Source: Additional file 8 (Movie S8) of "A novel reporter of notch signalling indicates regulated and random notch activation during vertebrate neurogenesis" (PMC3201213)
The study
The authors build a fluorescent reporter of Notch signalling and use it to follow single neural progenitors in the developing chick spinal cord, relating Notch activity to the cell cycle.

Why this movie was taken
It follows one cell lineage in a cultured neural tube slice from a chick embryo electroporated at stage HH8-HH11 with two plasmids. pHes5-VNP uses the promoter of the Notch target Hes5-1 to drive a short-lived nuclear Venus protein (shown green; yellow where it overlaps red) and reports Notch activity. pCAG-CherryNLS (red) is a stable nuclear marker of electroporated cells. Blue dots mark the analysed lineage. Basal is left, apical is right. Single panel; wide-field, deconvolved maximum intensity projections of 30 planes 1.5 µm apart. The printed clock runs from -00:49 to 18:12 hours, about 7 min per frame; zero is probably mitosis, the reference used in the paper's charts. No scale bar.

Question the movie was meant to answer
Does the reporter signal change in the marked lineage, and if so when relative to cell division and in which cells?

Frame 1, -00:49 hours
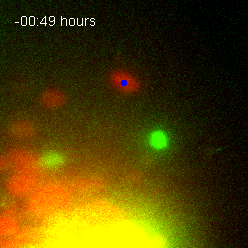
The neural tube wall is a pseudostratified epithelium in which progenitors span from the basal to the apical surface. In such tissue, nuclei replicate DNA more basally, move apically in G2, divide at the apical surface and then move back. Newborn neurons present Delta ligands to neighbouring progenitors; ligand binding releases the Notch intracellular domain, which enters the nucleus and activates targets such as Hes5-1, holding back differentiation. Venus reports that promoter's output with a delay for synthesis and fluorophore maturation, and because it is short-lived, its signal should also fall when transcription stops.

The marked cell has a compact, oval CherryNLS nucleus lying apical to several other labelled nuclei, with no Venus evident above background. If time zero is mitosis, it is probably in G2, nearing division; its enclosed Cherry signal fits a nucleus that has not yet broken down its envelope. Low Notch output is the simplest reading, but the cell might lack the reporter plasmid; only later Venus in this lineage would exclude that. A neighbour farther apically shines strongly with Venus but shows little Cherry, so reporter output already differs between cells, although uneven plasmid uptake may contribute. The movie can now test whether division is followed by Notch activation in one daughter, both or neither.

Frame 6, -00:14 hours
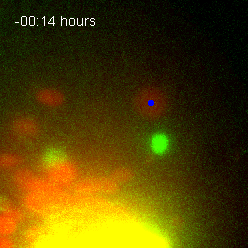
The marked progenitor enters mitosis. Its CherryNLS signal, confined to a compact nucleus at -00:49, dims and spreads by -00:42, which is best explained by nuclear envelope breakdown releasing the nuclear protein into the whole cell. The cell is still elongated then; it rounds up by -00:28 into a wide, faint sphere while shifting apically, then largely holds its shape and place. Simple defocus is less likely, because Cherry now fills a larger, round outline. This supports the earlier G2 reading, and zero as the division.

Envelope breakdown thus precedes most of the apical shift, so cortical actomyosin rounding, anchored at the apical attachment, probably draws the cell body the last distance. From other cells, a round stage like this suits spindle assembly and chromosome alignment, but chromosomes are not labelled here.

Venus remains undetectable in the lineage, though dilution through the cytoplasm would now hide a weak signal. The neighbouring Venus-positive cell stays bright, so detection itself has not failed.

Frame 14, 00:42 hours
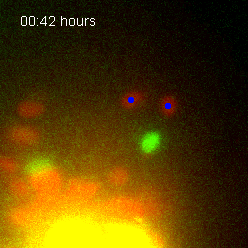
The progenitor divides between -00:07 and 00:07, confirming zero as mitosis, and both daughters then rebuild their nuclei. Their inherited CherryNLS is still diffuse at 00:07 to 00:14, then concentrates into two compact, brighter spots by 00:35. This reverses the earlier release and is best explained by nuclear envelopes resealing and importing the protein again. The similar Cherry in both suggests roughly equal inheritance of that marker, but says nothing about fate determinants.

The daughter nuclei start side by side, obliquely to the apicobasal axis. They separate slowly until 00:35, then the gap widens abruptly in the last step as the basal nucleus moves basally and its sister apically. Shared tissue drift cannot produce opposite movements, so at least this step is real separation. In mouse cortex, sister nuclei also leave the apical zone one after the other (PMC5931692); unequal timing of nuclear return is a reasonable guess here, but one step does not establish steady divergence.

Neither daughter shows Venus above background, even with nuclear import restored. Dilution therefore no longer easily hides a strong signal, but new Venus would need time to be made and mature, so a recent Notch response cannot be excluded.

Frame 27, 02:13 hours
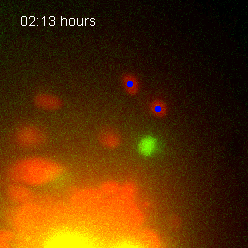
Both daughters are now in early interphase, with compact CherryNLS nuclei, and neither shows Venus above background. More than two hours after division, synthesis and maturation delays become a weaker excuse. The simplest reading is that no strong Notch response was under way around mitosis, although a recent or weak one could still be hidden and the reporter plasmid might be absent.

The sister nuclei draw together until about 01:45, then part again, mostly across the apicobasal axis rather than along it. The apical sister has moved basally while the other stays at nearly the same depth, so their lead and lag has shrunk. This corrects my earlier suggestion: their spacing is not steady divergence from unequal nuclear return. Crowding by neighbours or slice movement probably contributes; the more basal nucleus also elongates as it shifts.

The Venus-positive neighbour stays bright but looks rounder and slightly weaker. Reporter turnover could explain the dimming, as could bleaching or a focus change.

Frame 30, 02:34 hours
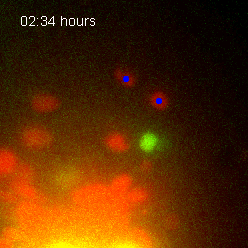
Neither sister has switched on detectable Hes5-1 reporter output: both remain CherryNLS-only at 02:34. The Venus-positive neighbour stays bright, so there is no sign that detection was lost.

The sisters' nuclei now part slightly along the apicobasal axis. The basal one edges basally and looks thinner and dimmer, while the apical one stays round at nearly the same depth. The basal nucleus is probably being squeezed between neighbours as it returns from the apical surface, though tilt or leaving focus could also thin and dim it. Both also shift sideways, as does the Venus-positive cell, so that component is probably slice drift.

Drift cannot explain the opposing movements of other nuclei. A strongly Cherry-positive nucleus nearer the basal side moves farther basally, apparently fastest in the last step, while a nucleus basal to the Venus-positive cell moves apically and brightens. This fits interkinetic migration of cells at different cell-cycle phases, with passive displacement by crowding a possible contributor.

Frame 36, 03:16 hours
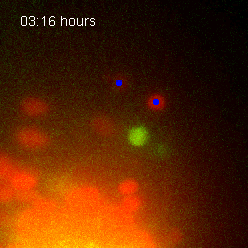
Neither sister shows detectable Hes5-1 reporter output more than three hours after division, but they are no longer equally easy to assess. The basal sister's CherryNLS fades sharply from about 02:55 as its nucleus edges basally, whereas the apical sister stays round and bright. Cherry is stable, so turnover is an unlikely cause, and another envelope breakdown so soon would be surprising. The basal nucleus is probably sinking or tilting out of focus, so missing Venus there is now weak evidence.

The nucleus seen migrating apically reaches the Venus-positive cell by 02:48, then its Cherry abruptly dims and spreads by 02:55. The speed resembles the marked progenitor's envelope breakdown, suggesting mitotic entry. However, the faint signal then shifts basally and no rounded cell is clear, so loss of focus remains possible.

The Venus-positive nucleus moves basally and dims modestly, separating from a fainter Venus patch on its apical side, possibly a trailing process or another cell.

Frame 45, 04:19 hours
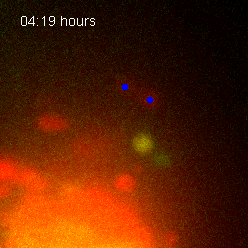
The Venus-positive neighbour is probably lowering its Hes5-1 output. Its Venus falls progressively, mostly after 03:37, while its CherryNLS holds or becomes relatively stronger. Defocus should dim both markers, so this changing balance better supports turnover of short-lived Venus after transcription slows. The fainter Venus patch on its apical side does not fade in parallel, arguing against general bleaching and suggesting a separate cell rather than a trailing process.

The marked sisters still show no detectable Venus. Their nuclei draw closer, mainly along the apicobasal axis. The basal sister's Cherry partly recovers around 03:51 to 04:05 before fading again, supporting focus change; the apical sister then dims too, so missing Venus is now weak evidence in both.

The suspected mitotic neighbour drifts basally and disappears without a visible division, weakening that reading. One of two basal Cherry-positive nuclei is gone by 04:19, with a broad faint signal apical to it: possibly envelope breakdown, though loss of focus is equally plausible.

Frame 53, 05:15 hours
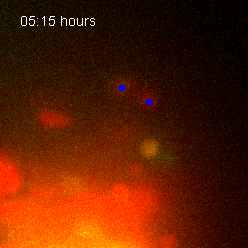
The basal marked sister may be starting a Notch response. Its Venus is weak but exceeds background in most frames from 04:47 to 05:15, whereas the apical sister's does not; this is still too faint to say how strong the response is. Its CherryNLS is only a little easier to see, and the sisters' spacing and depth hardly change, so movement is not an obvious cause.

The Venus-positive neighbour continues to lose Hes5-1 reporter output: its Venus halves in roughly an hour while CherryNLS persists and increasingly dominates the nucleus by 05:15. This change within one nucleus fits decay of short-lived Venus after transcription slows, and its slight apical shift does not explain it. The separate Venus patch beside it now fades too, weakening my earlier argument against bleaching, so some shared signal loss may contribute.

A small Cherry-positive body near the Venus-positive cell becomes more persistent. A similar one was faintly visible beside that cell at 02:20 to 02:55 and again at 04:12, so an intermittently focused nucleus is likelier than a body newly produced here, although its size would also fit a shrunken dying cell.

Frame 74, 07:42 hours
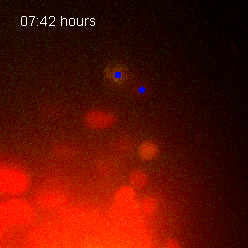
The basal sister has activated Notch signalling while its sibling has not detectably done so. Its Venus stays weak until about 06:04, is clear from 06:11 to 06:39, dips around 06:53 and is clear again by 07:21. CherryNLS in the same nucleus dips at the same time, so the interruption is probably a focus change rather than Notch switching off and on. Venus haze and the older Venus-positive nucleus both fade meanwhile, so neither spillover nor a general gain in signal explains the rise. Hes5-1 transcription must have begun before Venus became visible, but the reporter still appears hours after division. This shows that the lineage carries the reporter, so the apical sister's silence probably reflects low Notch output, although unequal plasmid inheritance and its fading CherryNLS leave doubt.

The older Venus-positive nucleus becomes increasingly Cherry-dominated, supporting reporter shutdown. A nearby elongated nucleus moves apically, with its largest step between 06:04 and 06:25, consistent with interkinetic migration. The small Cherry-positive body becomes larger and rounder overall, which supports an incoming nucleus over a shrunken dying one.

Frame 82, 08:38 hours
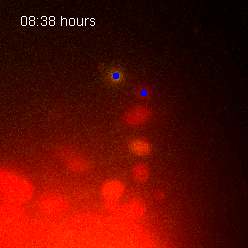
The basal sister sustains its Notch response, and the difference between the sisters becomes more convincing. Its Venus becomes more compact by 07:49 and stays detectable to 08:38, fluctuating without a steady climb. Because this Venus is short-lived, persistence over an hour suggests continued synthesis rather than a single brief pulse, though its half-life is not measured here. The apical sister's CherryNLS becomes faintly visible again by 08:38 without detectable Venus, making loss of focus a weaker explanation for its silence. Low Notch output is likelier, but uneven plasmid inheritance remains possible.

The elongated Cherry-positive nucleus continues apically throughout the interval and tilts as it goes, reaching a depth close to the apical sister. Neighbouring nuclei shift basally, so slice drift cannot explain its movement; apical migration before division is probable, but it has not rounded up. The older Venus-positive nucleus flattens while retaining some Venus, so its reporter decline has slowed or paused.

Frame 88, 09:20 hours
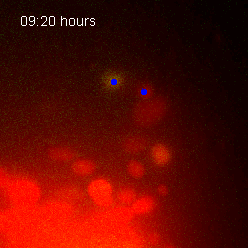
The elongated Cherry-positive nucleus that had been migrating apically now enters mitosis, which supports the pre-division reading. Its CherryNLS dims and spreads through a still-elongated outline between 08:45 and 08:52, then fills a large, faint, nearly round cell by 09:06, sitting farther apically. This repeats the marked progenitor's order: probable envelope breakdown first, then rounding and a last apical shift. The cell looks slightly oval at 09:20 but has not divided.

The older Venus-positive nucleus jumps apically between 08:52 and 08:59, flattens along the apicobasal axis at 09:06, then rounds again. It may be migrating in G2, or be squeezed by the rounding cell or the faint nucleus now visible just basal to it. It keeps some Venus.

The basal sister sustains its Hes5-1 reporter output, though its Venus looks more diffuse by 09:20. The apical sister's CherryNLS stays faint, without detectable Venus, so the sisters' difference persists.

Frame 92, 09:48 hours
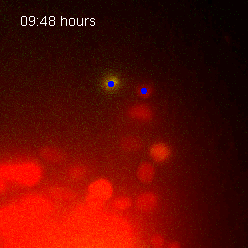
The neighbouring progenitor probably leaves mitosis. Its diffuse CherryNLS still fills a large, rounded cell at 09:27, but by 09:34 the outline flattens and lengthens along the apicobasal axis, and by 09:41 to 09:48 Cherry is concentrated in a smaller, brighter oval lying farther basally. Nuclear envelope resealing and renewed import would explain this, as in the marked division, about 50 minutes after its envelope broke down. Two daughters are not resolved: they may overlap in projection, or one may be out of focus, so division itself is inferred.

The basal sister keeps its Hes5-1 reporter on. Its Venus brightens at 09:27, drops at 09:34, then is strong at 09:41 and 09:48, so the diffuseness I noted at 09:20 was passing fluctuation, not decline. Continued Notch-driven synthesis remains likely. The apical sister stays faintly Cherry-positive without detectable Venus, preserving the asymmetry.

The older Venus-positive nucleus becomes rounder and keeps some Venus without entering visible mitosis, so squeezing by neighbours remains plausible.

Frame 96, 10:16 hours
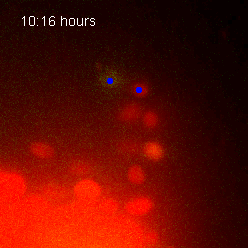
The neighbouring progenitor has now visibly produced two daughters, so the division I could only infer at 09:48 is well supported. Its single CherryNLS-positive oval lengthens at 09:55, resolves into two bodies at 10:02, and by 10:16 forms two separate nuclei lying mainly along the apicobasal axis. Overlap in projection probably hid the pair earlier. The basal daughter is fainter and broader, more likely from focus or tilt than unequal inheritance. Neither shows detectable Venus, but new reporter would not yet be expected.

The basal marked sister keeps making Hes5-1 reporter although its nucleus looks weaker. Its Venus dips at 09:55, partly recovers at 10:02, then becomes weak and diffuse at 10:09 to 10:16, but its CherryNLS falls even more. Venus relative to Cherry therefore rises, which argues for defocus and against Notch shutdown. Meanwhile, the apical sister's CherryNLS strengthens without Venus appearing, making loss of focus a poorer explanation for its silence; unequal reporter plasmid inheritance remains possible.

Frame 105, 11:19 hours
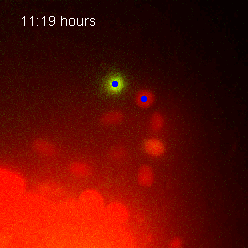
The basal sister increases its Hes5-1 reporter output. Its Venus is weak at 10:16 to 10:23, partly recovers at 10:37, dips at 10:51, jumps by 10:58, and is brightest and most compact at 11:19. Its fainter CherryNLS swings in the same frames, so focus probably causes the rapid rises and dips. Underneath them Venus climbs relative to Cherry, from about 1.5 to more than twofold in this hour, and a change of focus should not shift that balance. Notch-driven synthesis is therefore probably still accelerating beyond Venus turnover. The apical sister's CherryNLS nucleus becomes rounder and brighter without detectable Venus, so poor focus hardly explains its silence and the sisters' difference sharpens.

The neighbouring progenitor's daughters part along the apicobasal axis. The basal one travels basally while the other stays apical and narrows, opposing movements that slice drift cannot explain. This fits unequal timing of nuclear return after mitosis. Neither shows Venus about an hour after dividing, as expected so early.

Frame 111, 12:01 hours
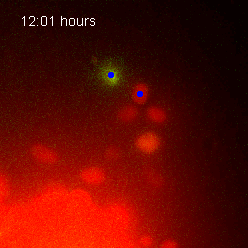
The basal sister's Hes5-1 reporter output approaches a plateau. Its Venus is weak and diffuse at 11:33, reaches its strongest level so far at 11:47 to 11:54, then drops again at 12:01. Its CherryNLS makes similar swings while Venus relative to Cherry stays a little above twofold, so these are more likely focus changes imposed on sustained Notch-driven synthesis than real on-off pulses. A steady balance with a short-lived protein implies that production now roughly matches turnover. The apical sister stays clearly Cherry-positive without detectable Venus, so the asymmetry persists twelve hours after division.

A Cherry-positive nucleus beside the older Venus-positive cell may be entering mitosis. It is compact at 11:47, dims sharply by 11:54 and is a broad, faint patch slightly farther apically at 12:01. Nearby nuclei do not fade alike, and the speed fits envelope breakdown, but loss of focus remains possible until rounding or division appears.

The neighbouring progenitor's probable basal daughter drifts back apically, narrowing the gap with its sibling. Its earlier basal movement was therefore not steady nuclear return; crowding may be pushing it back.

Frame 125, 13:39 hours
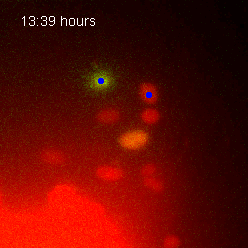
The apical sister may be beginning its own Notch response. Its nucleus carries a faint trace of Venus from about 12:43, slightly stronger by 13:25 to 13:39, while the equally Cherry-positive nucleus beside it stays at background, so spillover or bleed-through is unlikely. The trace is far weaker than in the basal sister, whose Venus fluctuates but stays about twice its Cherry, so a strong Hes5-1 reporter asymmetry lasts beyond thirteen hours. The sisters separate along the apicobasal axis, the basal one moving basally and the other apically. Shared drift cannot produce opposite movements; different interkinetic phases or crowding might.

The suspected mitosis is confirmed. The broad, faint CherryNLS patch fills a large round cell at 12:15 to 12:36, then resolves by 12:50 into two bodies that persist and regain compact nuclear Cherry, fitting envelope reassembly about an hour after probable breakdown. These daughters lie mainly across the apicobasal axis, suggesting a division in the epithelial plane, and lack detectable Venus.

The older Venus-positive nucleus moves basally, elongates and gains Venus relative to Cherry, especially after 13:04. Its Notch output is probably rising again, so the reporter shutdown I inferred earlier was not permanent. Since the marker balance changes, refocusing alone is a poor explanation.

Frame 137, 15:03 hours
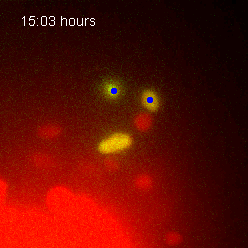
The apical sister has now clearly activated Notch signalling. The faint Venus in its nucleus strengthens after 13:46, is plain by 14:07 and then rises steadily through 15:03 while its CherryNLS stays constant. The Cherry-positive nucleus touching it stays free of Venus, so spillover or a general rise in detection is unlikely. This excludes my earlier doubt that this sister lacked the reporter plasmid, and changes the reading of the asymmetry: the sisters differed in when they responded, by roughly eight hours, not in whether they could. Hes5-1 transcription must have started before Venus appeared. Both are probably receiving Notch signal as progenitors, though fate is not shown.

The basal sister moves apically as its Venus weakens by 14:49 to 15:03. Part of this dip is shared with Cherry, but Venus also falls relative to Cherry from about 14:07, so its Hes5-1 output is probably starting to decline just as its sibling's rises. The older Venus-positive nucleus continues gaining Venus over Cherry while moving basally, strengthening the case for reactivation.

One daughter of the earlier neighbouring division travels far basally while its sibling stays apical, so its nuclear return may only have been delayed, perhaps by crowding.

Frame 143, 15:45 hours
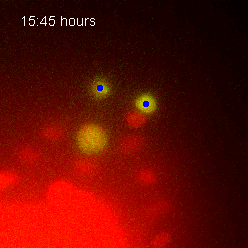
The marked sisters exchange rank in Hes5-1 reporter output. The apical sister's Venus goes on rising against constant CherryNLS, passes the basal sister's and by 15:31 also leads relative to Cherry. The basal sister moves basally and keeps Venus, but its Venus-to-Cherry balance continues to fall, which focus alone should not cause. Its Notch output is probably waning without having stopped.

The older Venus-positive neighbour enters mitosis while still carrying Hes5-1 reporter. Its compact nucleus persists to 15:17, then Venus and CherryNLS dim and spread together between 15:24 and 15:31, before the cell becomes a large, even sphere by 15:38. Simultaneous release of both nuclear proteins strongly supports envelope breakdown rather than Notch shutdown: their shared dimming is dilution. Its renewed Notch response was therefore under way in the hours before division. Unlike the earlier mitoses, this cell moves basally beforehand and rounds without a clear last apical shift. It may be dividing away from the apical surface, though that surface is not marked.

A Cherry-positive nucleus beside the rounded cell moves apically and becomes broader by 15:45; it may be migrating, pushed aside or beginning mitosis.

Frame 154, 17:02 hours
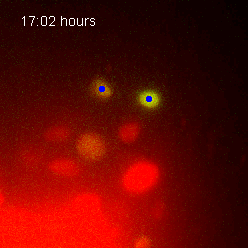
The older Venus-positive neighbour appears stalled in mitosis. It remains a large, undivided sphere with diffuse CherryNLS at 17:02, about 90 minutes after probable envelope breakdown, whereas earlier divisions here took roughly 40 to 60 minutes. Its Venus roughly halves in an hour from 15:59 while Cherry falls much less, so loss of short-lived reporter now adds to the earlier dilution. Transcription is generally silenced in mitosis, so Venus is probably not being replaced; this is not evidence of lost Notch signalling. Spindle checkpoint arrest could cause the delay, as could light damage, since strong illumination prolongs mitosis in cultured human cells (PMC10620154).

The gap between the marked sisters widens. The apical sister levels off at high Venus, while the basal sister's Venus briefly brightens around 16:20 together with Cherry, then falls until the two markers are about equal by 17:02. Its balance has been drifting toward Cherry throughout, so its Hes5-1 output continues to decline; defocus alone would not shift the ratio.

The broad Cherry-positive nucleus fades by 15:59 without visible mitosis. A much brighter, large oval cell appears more apically in the last frame only, at 17:02; it may be rounding for division, but its origin is unresolved.

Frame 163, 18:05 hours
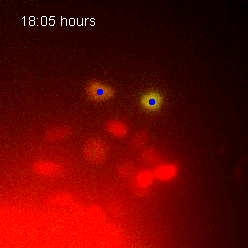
The apical sister's Hes5-1 output probably passes its peak while the basal sister's stays low. Apical Venus holds its plateau until 17:30, then falls by about a fifth by 18:05 while its CherryNLS does not change, so the nucleus shifts toward Cherry without having dimmed overall. The basal nucleus keeps residual Venus under dominant CherryNLS, supporting its earlier decline, and that residue is roughly steady as apical Venus falls, so shared bleaching is a poor explanation. Both nuclei remain compact, so neither has begun another mitosis.

The stalled neighbour still has not divided about 2.5 hours after envelope breakdown. Its Venus nears background and the sphere loses roughly a fifth of its diameter after 17:02, strengthening mitotic arrest over simple delay; eventual death is possible but not shown.

The large oval Cherry cell has probably divided. Its signal falls abruptly to a broad, faint patch by 17:09, as after envelope breakdown, then two compact bodies brighten at 17:44 and persist side by side, mainly along the apicobasal axis, without detectable Venus. Fainter nuclei seen nearby before 17:44 remain visible beside them, so the pair is not simply those nuclei brightening. Renewed import into daughter nuclei fits, but cytokinesis was not resolved and the abrupt dimming may be partly focus, so two arriving nuclei remain possible.

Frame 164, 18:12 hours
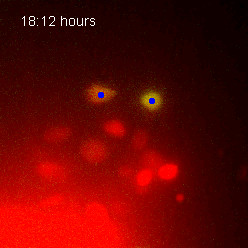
Neither marked sister changes its Notch state in this last seven-minute step. The apical nucleus stays rich in Venus, and the basal one keeps residual Venus under stronger CherryNLS, so the apical decline I inferred at 18:05 is not clearly extended. The basal nucleus now tapers toward the apical side, perhaps from squeezing or early migration. Both remain in interphase about 18 hours after their birth, so this lineage shows two Notch responses separated by hours. The movie ends before showing either sister's fate.

The two bright Cherry-positive bodies separate slightly, opening a gap while each stays compact. This fits daughter nuclei moving apart after division, though it does not exclude two arriving nuclei. The stalled neighbour remains round and undivided, with neither mitotic exit nor fragmentation, so arrest is still the likelier reading.

A small Cherry-positive body is visible apically near that pair. One was already there at 17:44 to 17:58, faded by 18:05 and has now returned at nearly the same place, so it is probably moving in and out of focus rather than newly formed. Its small size would fit a dying-cell fragment, but its origin is not shown.

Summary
Neural progenitors move their nuclei through the neural tube wall, divide mainly near its apical surface and receive Delta-Notch signals from neighbours. Known Notch signalling switches on Hes5-1 and restrains differentiation; here, short-lived Venus reports that promoter's output with a delay.

The marked progenitor had no detectable Venus. Its nuclear envelope probably broke down by -00:42, it rounded by -00:28, and it divided between -00:07 and 00:07. Two nuclei reimported CherryNLS by 00:35. The basal sister showed traces of Venus from about 04:47 and was clearly positive by 06:11. Its brightness swung for hours, mostly through focus changes, but Venus relative to Cherry climbed to about 11:20, held until about 14:00 and then fell. The apical sister was Cherry-only until a faint trace from about 12:43, clear at 14:07; it overtook its sibling between 15:03 and 15:31, levelled off near 16:00 and slipped after 17:30. At 18:12 both nuclei were still in interphase, the apical one rich in Venus and the basal one Cherry-dominated. A neighbour's Venus fell, then rose relative to Cherry from 13:04, before probable mitosis at 15:24 to 15:31.

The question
Yes: the reporter changes in the marked lineage. Venus is undetectable before and soon after division, then appears in both daughters, basal first (trace 04:47, clear 06:11) and apical later (trace 12:43, clear 14:07). The frames at 09:20 and 13:39 show the asymmetry; 18:12 shows Venus in both, now stronger in the apical sister. The movie answers clearly that both daughters respond, but only partly when. Venus lags transcription, focus varies, and the basal sister was hard to see around 03:16 to 04:19, so its onset and tracking are less secure. Cell-cycle phase is unmarked after division, and neither daughter's fate is shown. One lineage cannot establish a rule.

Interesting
First, sisters respond about eight hours apart, and the basal response starts to wane around 14:00, just as the apical one rises. They might be signalling to each other, or each might meet Delta from other cells at different times. The delay is fairly sure; the cause is a guess from timing alone. Basal Venus falls over hours, more slowly than the roughly one-hour halving in a neighbour, so its synthesis probably weakened rather than stopped. Pairing the reporter with a Delta1 reporter, or ablating one sister, would test this.

Second, the older Venus-positive neighbour apparently lowered, then restored, Hes5-1 output before rounding, and stayed undivided for more than 2.5 hours. Reactivation is moderately sure; arrest is likely but could reflect light damage, which prolongs mitosis in cultured human cells (PMC10620154). Labelled chromosomes, lower light doses and a constant-promoter short-lived reporter would separate these causes.

Third, in two progenitors CherryNLS dispersed before rounding and the last apical shift, suggesting that mitotic rounding completes nuclear movement. This order is fairly sure in two cells, but its mechanism is not. Imaging an envelope marker and myosin II, then inhibiting myosin acutely, would test it.

